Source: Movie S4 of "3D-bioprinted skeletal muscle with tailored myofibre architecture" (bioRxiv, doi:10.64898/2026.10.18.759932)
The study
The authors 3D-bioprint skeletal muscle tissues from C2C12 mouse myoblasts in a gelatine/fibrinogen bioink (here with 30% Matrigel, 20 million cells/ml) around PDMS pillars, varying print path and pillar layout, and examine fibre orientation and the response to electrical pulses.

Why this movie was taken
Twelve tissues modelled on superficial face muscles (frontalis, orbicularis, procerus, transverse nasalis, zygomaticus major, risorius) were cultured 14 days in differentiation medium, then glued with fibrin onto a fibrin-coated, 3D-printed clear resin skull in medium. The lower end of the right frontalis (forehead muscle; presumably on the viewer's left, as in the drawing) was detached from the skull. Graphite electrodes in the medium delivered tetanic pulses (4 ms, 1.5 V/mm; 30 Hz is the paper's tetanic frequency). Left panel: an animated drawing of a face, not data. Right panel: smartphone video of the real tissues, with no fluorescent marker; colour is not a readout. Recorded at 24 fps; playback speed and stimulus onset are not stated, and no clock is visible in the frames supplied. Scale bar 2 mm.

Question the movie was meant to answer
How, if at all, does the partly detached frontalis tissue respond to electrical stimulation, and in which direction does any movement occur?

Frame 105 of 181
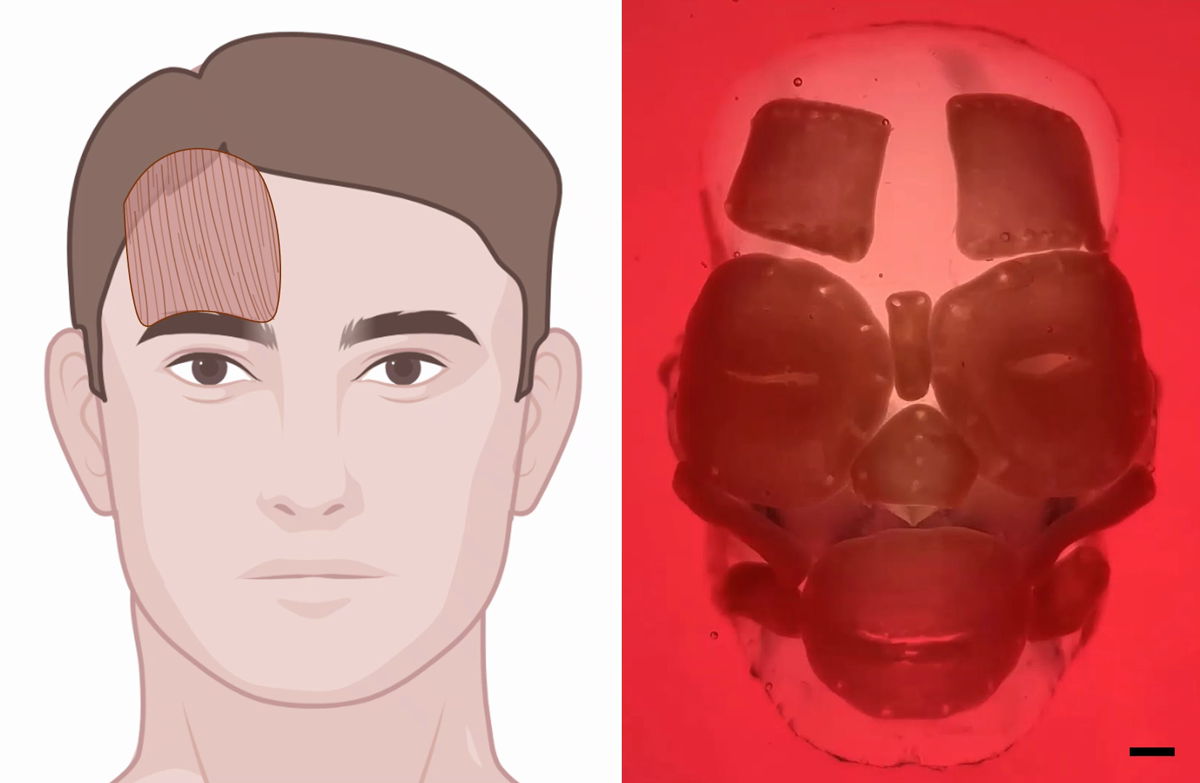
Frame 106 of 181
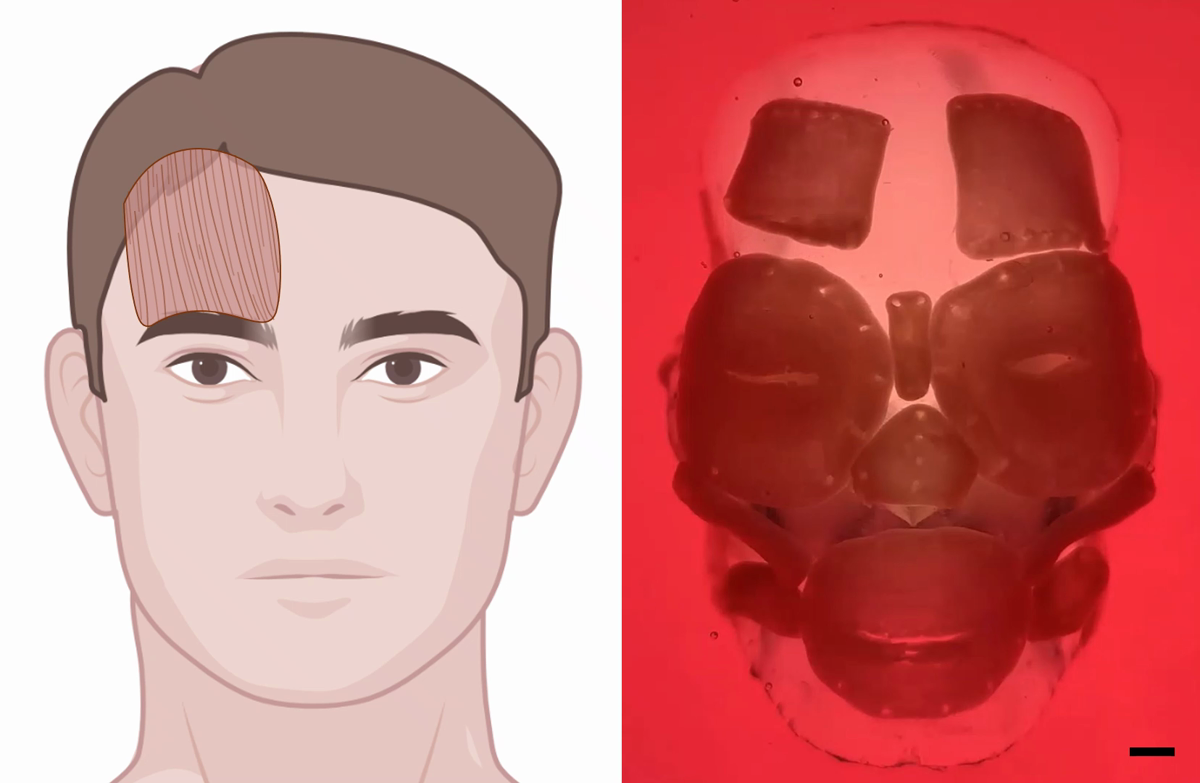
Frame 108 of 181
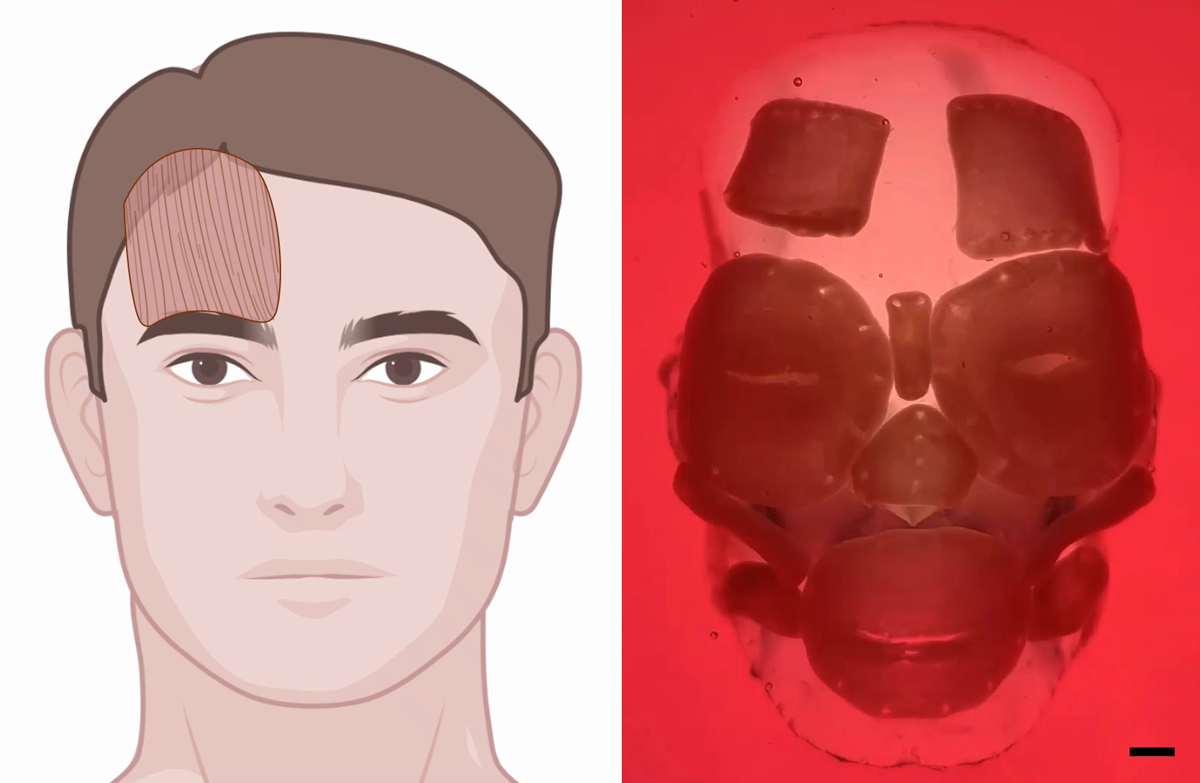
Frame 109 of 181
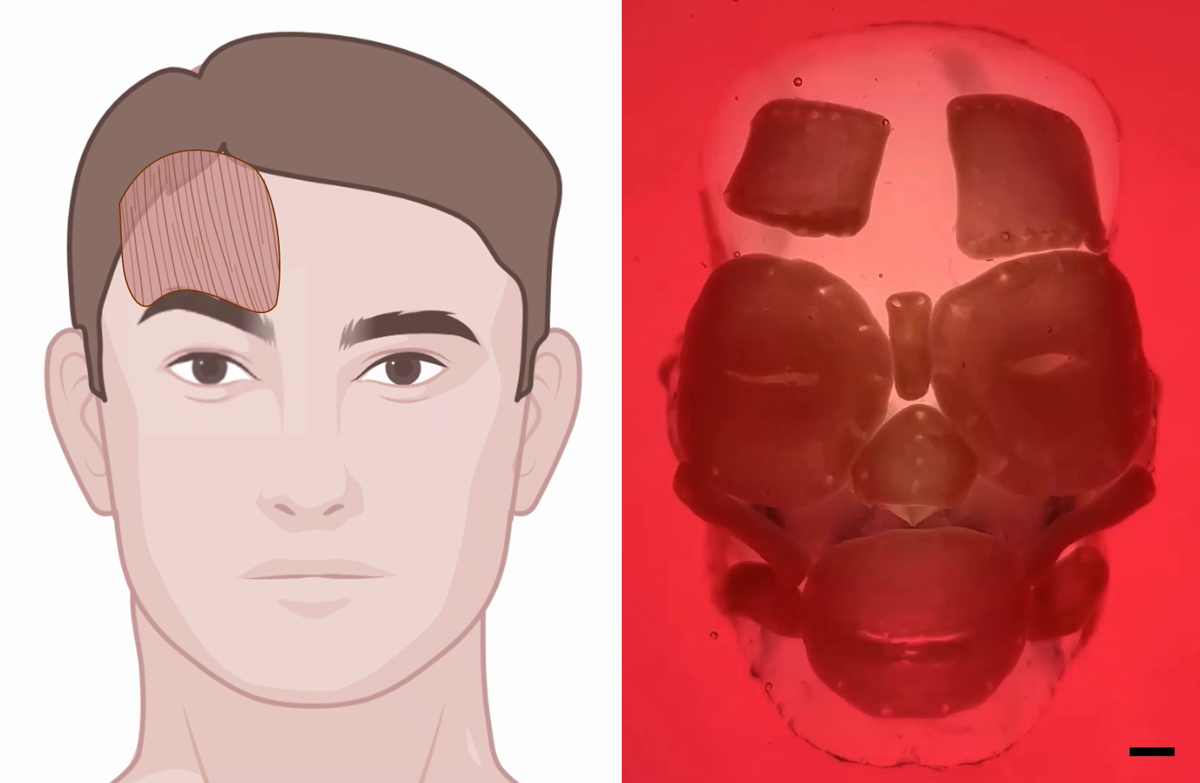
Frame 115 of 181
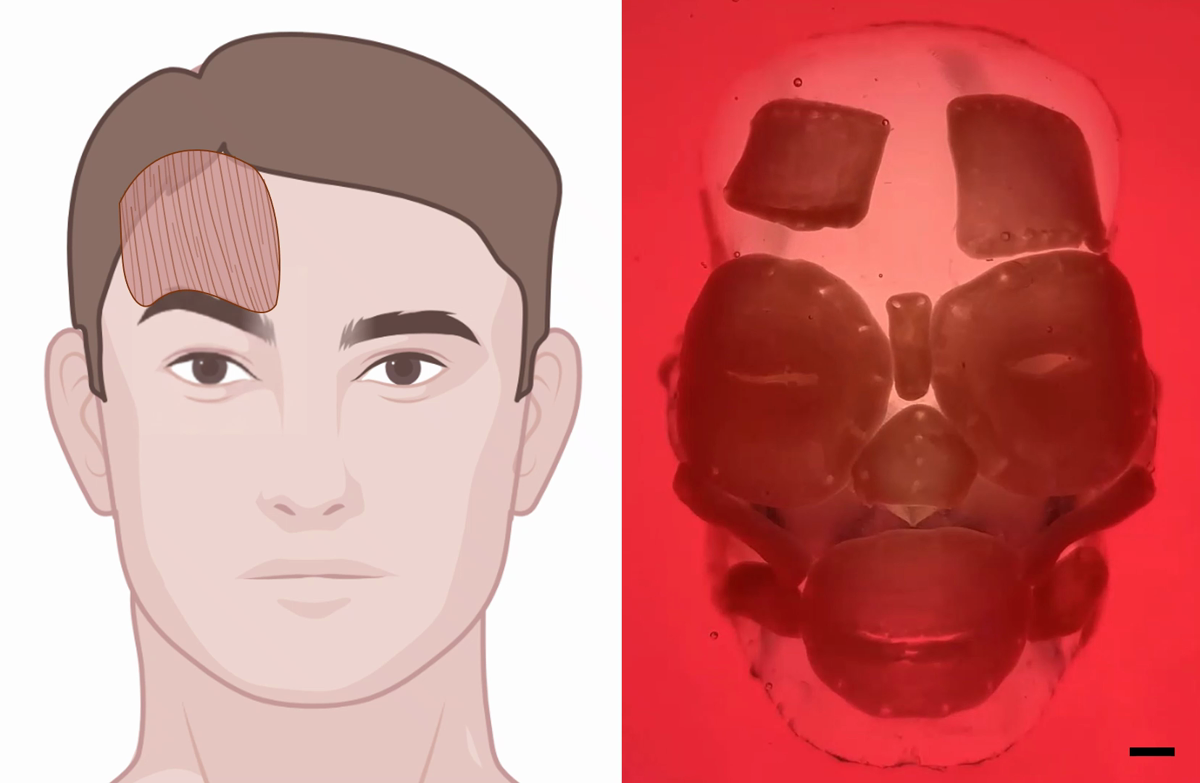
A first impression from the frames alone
Very large free shortening, nearly 30% of the inner side, in a C2C12 tissue. Frames: the inner corner rises about 2 mm toward a fixed scalp border, most of it within four frames. Inference: approaching 30% over a centimetre-scale printed sheet would require many myotubes aligned and activated together along most of its length, with little matrix resistance. It may be inflated by edge curl, out-of-plane tilt or release of stuck slack. The background predicts direction, not amplitude, so this is potentially the strongest functional result in the movie.

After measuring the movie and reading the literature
Freed printed forehead muscle pulls up unevenly
In the one printed mouse-cell forehead muscle that was filmed with its lower end freed, a single contraction made the inner edge look 29% shorter but the middle only 14%, and a single camera cannot tell how much of this is true shortening and how much is curling, tilting or released slack.

What could not be tested comes first. There is one camera, one detached muscle and one contraction, with no stimulus mark and no side view. The size of the projected movement is measured; the true fibre strain and the electrical cause are not.

The freed lower end is pulled strongly toward the scalp. The inner side shortens from 6.67 to 4.76 mm (28.6%) between frames 104 and 115, mostly in four frames, while reference marks stay still. The first reader's figure is right as an edge maximum. Across the sheet the change is 18% on the outer flank, 14% in the middle and 29% at the inner edge.

The first reader's refuter, internal markers moving by only a few per cent, did not occur. The lower pillar-hole row comes about 20% closer to the upper holes. The rise and partial relaxation, the vertical fibres and the small motion when both ends are glued fit muscle contraction acting on a free end.

The claim of activation along most of the length is not supported. In the middle and mid-outer strips the upper part hardly darkens or moves. If the lower half carries the whole change, its projected shortening would be about 35-45% (inference), more than I would accept for cultured myotubes. The free rim also becomes broader and darker, a pale flap emerges and the sheet narrows slightly. Rolling or tilting of the free end is the simplest addition, but it is inferred. About 21% of the inner-edge travel is not reversed by the last frame; slack, a broken bond or slow relaxation could explain this.

Some measurements go against my reading. The inner strip darkens by 28% through its body, as true shortening would give. Border contrast is kept at both flanks, though it drops 30% in the middle. A few upper patches gave weak non-zero shifts. In Movie S2 the unanchored left frontalis, which is folded, reaches 16.6%, and the right 6.4%. Shortening above the paper's 2% for parallel tissues in a sparser ink therefore recurs, but 0 of 4 other frontalis recordings reach 29%.

The paper shows the displacement in Fig. 5E and Movie S4; I found no amplitude. The nearest paper opened reports about 3-7% for printed mini-muscles, and a review gives about 1% as typical. Bending actuators travel millimetres without comparable axial strain being shown. What remains is a large, uneven displacement in one tissue, with true strain unknown. A side view and markers at several heights would decide.

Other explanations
1. Pure in-plane shortening of 20-29% over the whole sheet: about 8%. For: marker travel. Against: unchanged upper density and patches; 14% in the middle.
2. In-plane shortening limited to the lower part and inner edge because the top stays stuck to the skull: about 15%. For: where the motion is; inner-strip darkening; the authors say gluing restricts contraction. Against: needs about 35-45% local strain in the middle.
3. Mainly tilt or curl with only a few per cent fibre strain: about 10%. For: dark rim, pale flap, no widening, 2% in the paper's parallel tissues, and a 30% drop in lower-border contrast in the middle (36.5 to 25.4 per px), which could be defocus. Against: contrast is kept or rises at the inner (23.6 to 25.2) and outer (18.2 to 24.1) borders; the free end is not magnified.
4. Slack or adhesion release alone: below 2%, as 79% of the inner-edge change reverses.
5. Camera, drift or splice artefact: below 1%, since reference marks are still.

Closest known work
Nearest opened: PMC12510276 (passages), FLight-bioprinted mini-muscles of primary mouse myoblasts, length change about 3% spontaneous, 5% with calcium or caffeine, about 7% with acetylcholine. Same: printed aligned muscle, shortening as a percentage. Different: cells, ink, size, stimulus, one free end here, and a larger projected change here. What is left as new: only a larger projected edge displacement in one detached sheet, not a proven larger strain.
PMC13704023 (passages): review giving about 1% shortening for engineered muscle against 20% for native muscle, and a C2C12 tissue above 3% of 13 mm.
PMC13658790 (passages): bilayer muscle actuators with up to 6.6 mm motion by bending; shows that large tip travel need not be axial strain. 
PMC13138982 (keyword passages): no usable shortening value.
PMC12266124 (not opened; value from the review): C2C12 printed muscle-tendon actuator, 100-200 um.
Ten or fewer keyword searches of open papers; absence of a larger value is not proof.

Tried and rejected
High-pass template matching in the lower interior gave inconsistent shifts (NCC about 0.4-0.9), so no strain map is claimed; in the upper part a few weak matches disagreed with zero motion. Summed optical density falls 12% (red) and 8% (green) at the peak, so mass conservation by Beer-Lambert is only approximate, and it cannot tell tilt from thickening. The 'len' column in a check and the left-frontalis area in a check include neighbouring tissue and were discarded. No time in seconds is claimed, as playback speed is not stated. In Movie S2, tissue at frame 298 matches frame 100 exactly after a jump, consistent with a cut or loop, so its recovery was not used. My first version said edge contrast was not lost; that holds at the flanks but not in the middle, and is corrected.

